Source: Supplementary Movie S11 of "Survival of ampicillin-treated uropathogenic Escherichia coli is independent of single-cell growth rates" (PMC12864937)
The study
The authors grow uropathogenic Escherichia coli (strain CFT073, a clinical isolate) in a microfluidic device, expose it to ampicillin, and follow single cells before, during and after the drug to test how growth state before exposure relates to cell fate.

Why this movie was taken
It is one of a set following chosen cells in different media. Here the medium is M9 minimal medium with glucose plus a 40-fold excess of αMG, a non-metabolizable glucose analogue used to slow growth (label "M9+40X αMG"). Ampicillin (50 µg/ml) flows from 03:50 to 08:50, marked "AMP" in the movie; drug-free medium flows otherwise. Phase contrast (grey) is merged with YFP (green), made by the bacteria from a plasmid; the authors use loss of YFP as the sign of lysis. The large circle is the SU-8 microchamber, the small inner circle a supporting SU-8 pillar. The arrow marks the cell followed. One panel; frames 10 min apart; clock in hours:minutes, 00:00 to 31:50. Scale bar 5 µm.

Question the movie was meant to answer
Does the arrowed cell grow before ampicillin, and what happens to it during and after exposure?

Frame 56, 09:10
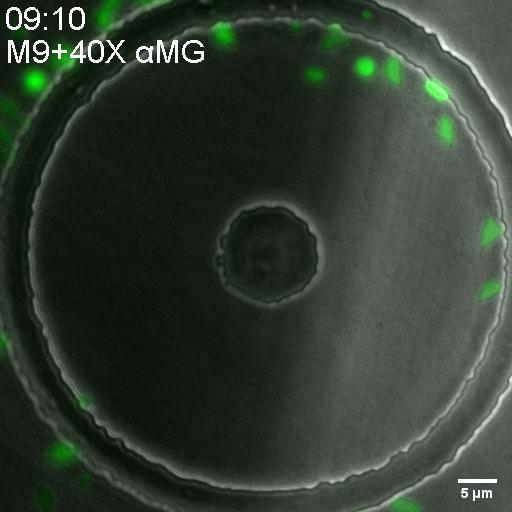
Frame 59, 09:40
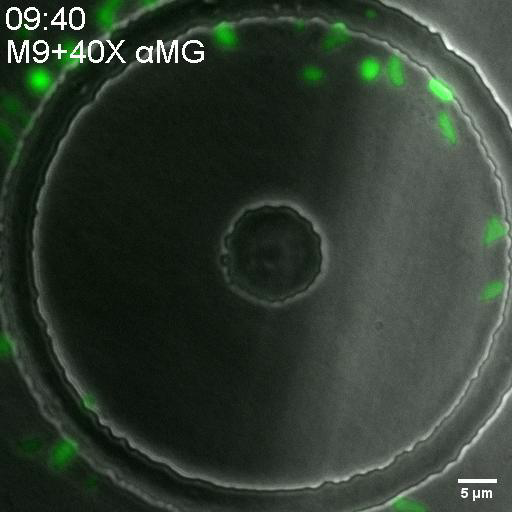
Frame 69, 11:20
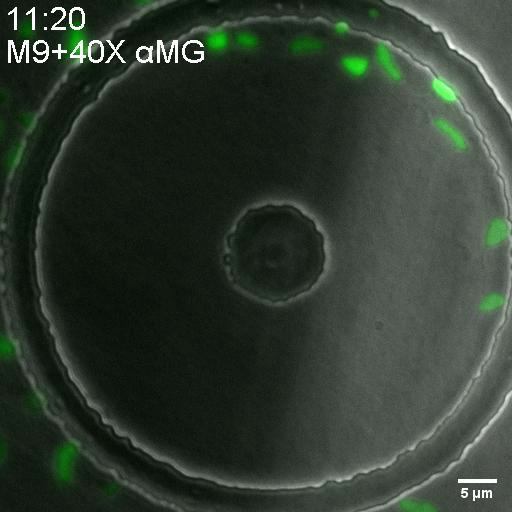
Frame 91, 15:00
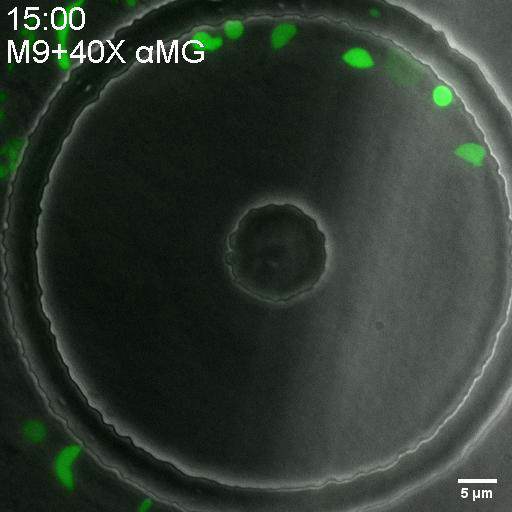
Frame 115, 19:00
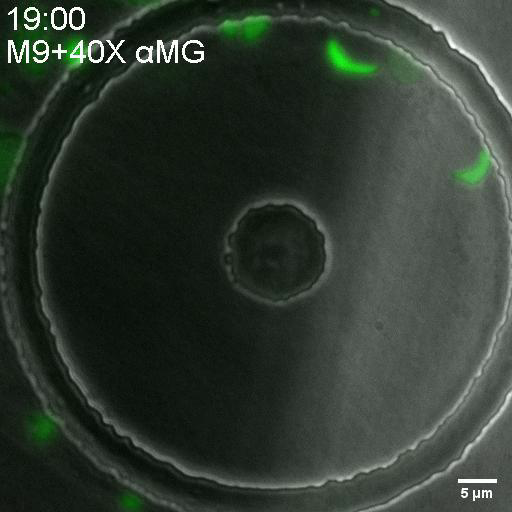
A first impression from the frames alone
Survivors about double their YFP over 12-17 hours without dividing, then vanish. Two bodies gain total YFP to about twice or more their washout value, and the side-wall one clearly gains area. Neither divides nor keeps a rod shape. The crescent vanishes by 21:40 and the tadpole by 26:00. This separates biosynthetic recovery from wall and division recovery: the cells are active yet doomed. L-form-like survival is known for ampicillin-treated E. coli, but prolonged growth ending in loss in αMG medium is a fate that neither persistence nor immediate lysis describes (inference).

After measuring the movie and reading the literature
Misshapen bacteria grow for hours, then disappear
After ampicillin is washed out, a minority of deformed bacteria (2 of 7 counted in this chamber) enlarge and gain fluorescent protein for 12 to 17 hours without dividing and then abruptly vanish, a fate the source paper mentions without measuring and another paper already calls "failed persisters".

What cannot be tested comes first: these movies carry no label for wall, membrane, septum or viability, and no osmotic test, so "wall recovery failed" is inference from shape. The comparison with plain M9 also failed: S10 bodies did not gain but many are clipped, and S6, where amoeboid bodies enlarge by eye, gave no usable tracks. No αMG effect is claimed.

Two misshapen bacteria, of seven counted in the open part of the chamber after washout, grow for many hours without making a daughter and are then lost. The upper cell's total YFP rose 2.55-fold by 21:30 and its area 2.2-fold; the side-wall cell's YFP rose 1.88-fold and its area 2.9-fold by 25:50. A cruder fixed aperture gives 2.0 and 1.7. Background and a static dot did not brighten. The upper cell idles, then doubles in about 4.9 h, near the bulk 292 min in this medium, which is hard to explain by late maturation. The side cell dims as it widens, so some of its area is swelling.

Each disappears within one 10-min frame. Lysis is the natural reading for the side cell. The upper cell was moving towards the wall, so escape remains open.

In S9 a stationary body rose 2.5-fold and vanished within five minutes. In S7, 3 of 6 cleanly tracked bodies rose at least 1.5-fold, 2 of 6 did not rise, and 18 of 24 could not be followed for 6 h. Of four S7 growers followed to the end, one vanished, two became dim swollen spheres whose local signal persisted, and one was still intact. So growth followed by loss is one fate among several: four events in three αMG movies. Rods recover to confluence in the same medium, so it does not forbid recovery.

The first reader's pixels hold; the claim of an undescribed fate does not. The source paper says similarly deformed cells "lysed during the recovery process", and Fig. 3c shows intact αMG cells falling after washout; Fig. 4 and the supplementary legends do not measure these cells after washout. PMC10090945 defines "failed persisters": cells that grow after ampicillin, never complete division and often suddenly lose fluorescence. L-form-like growth, including shape change in non-survivors, is also in print.

What remains is a measured, long-lasting case in UPEC under αMG. A full count of deformed cells that recover, swell or vanish, with wall and division labels, would show whether it matters.

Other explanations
1. Focus, rotation or display scaling: makes area noisy, but total YFP climbs while background and static dot do not; 0.05. 2. Fluorophore maturation only: the crescent's main rise starts about 6 h after washout, with larger area; 0.03. 3. Passive swelling alone: would leave total YFP constant; it clearly happens in some S7 bodies and contributes to the tadpole; 0.1 as sole cause. 4. Drift or washout out of view instead of lysis: crescent 0.45 (moving towards the wall), tadpole 0.25; no large new body was found outside. 5. αMG specifically blocks recovery: rods regrow to confluence in αMG in S7 and S9 and green growth fills the area outside this chamber; no usable M9 comparison; 0.1.

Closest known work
PMC10090945 (opened) is nearest: after ampicillin, E. coli "failed persisters" grow, do not complete division, stop and often suddenly lose fluorescence, about 2% of the persister population. Same fate; left as new are only the UPEC strain in αMG, the amoeboid shape, and the measured 12-17 h duration (I read passages, not its whole time courses). PMC12074638 (opened): L-form-like growth and amoeboid crawling of ampicillin-treated E. coli, rods restored, radical shape change also in non-survivors. Source paper PMC12864937 (opened): names lysis during recovery without measuring growth. PMC9603335 and PMC7991099 (abstracts only): E. coli L-form proliferation and reversion.

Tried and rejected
Simple thresholding merged neighbours and jumped bodies (replaced by watershed). Automatic S7/S9 links include text, colonies and merges; S7 was repeated as a cohort with jump rejection, which lost 18 of 24 bodies before 6 h. I first read a dim S7 sphere as a lysed ghost; its local signal did not drop (16,070 to 18,086), so that claim is withdrawn. S10 total-YFP ratios were at most 1.25 but many bodies are clipped at 255. S6 quantification yielded no tracks. First S7 ending check crashed.

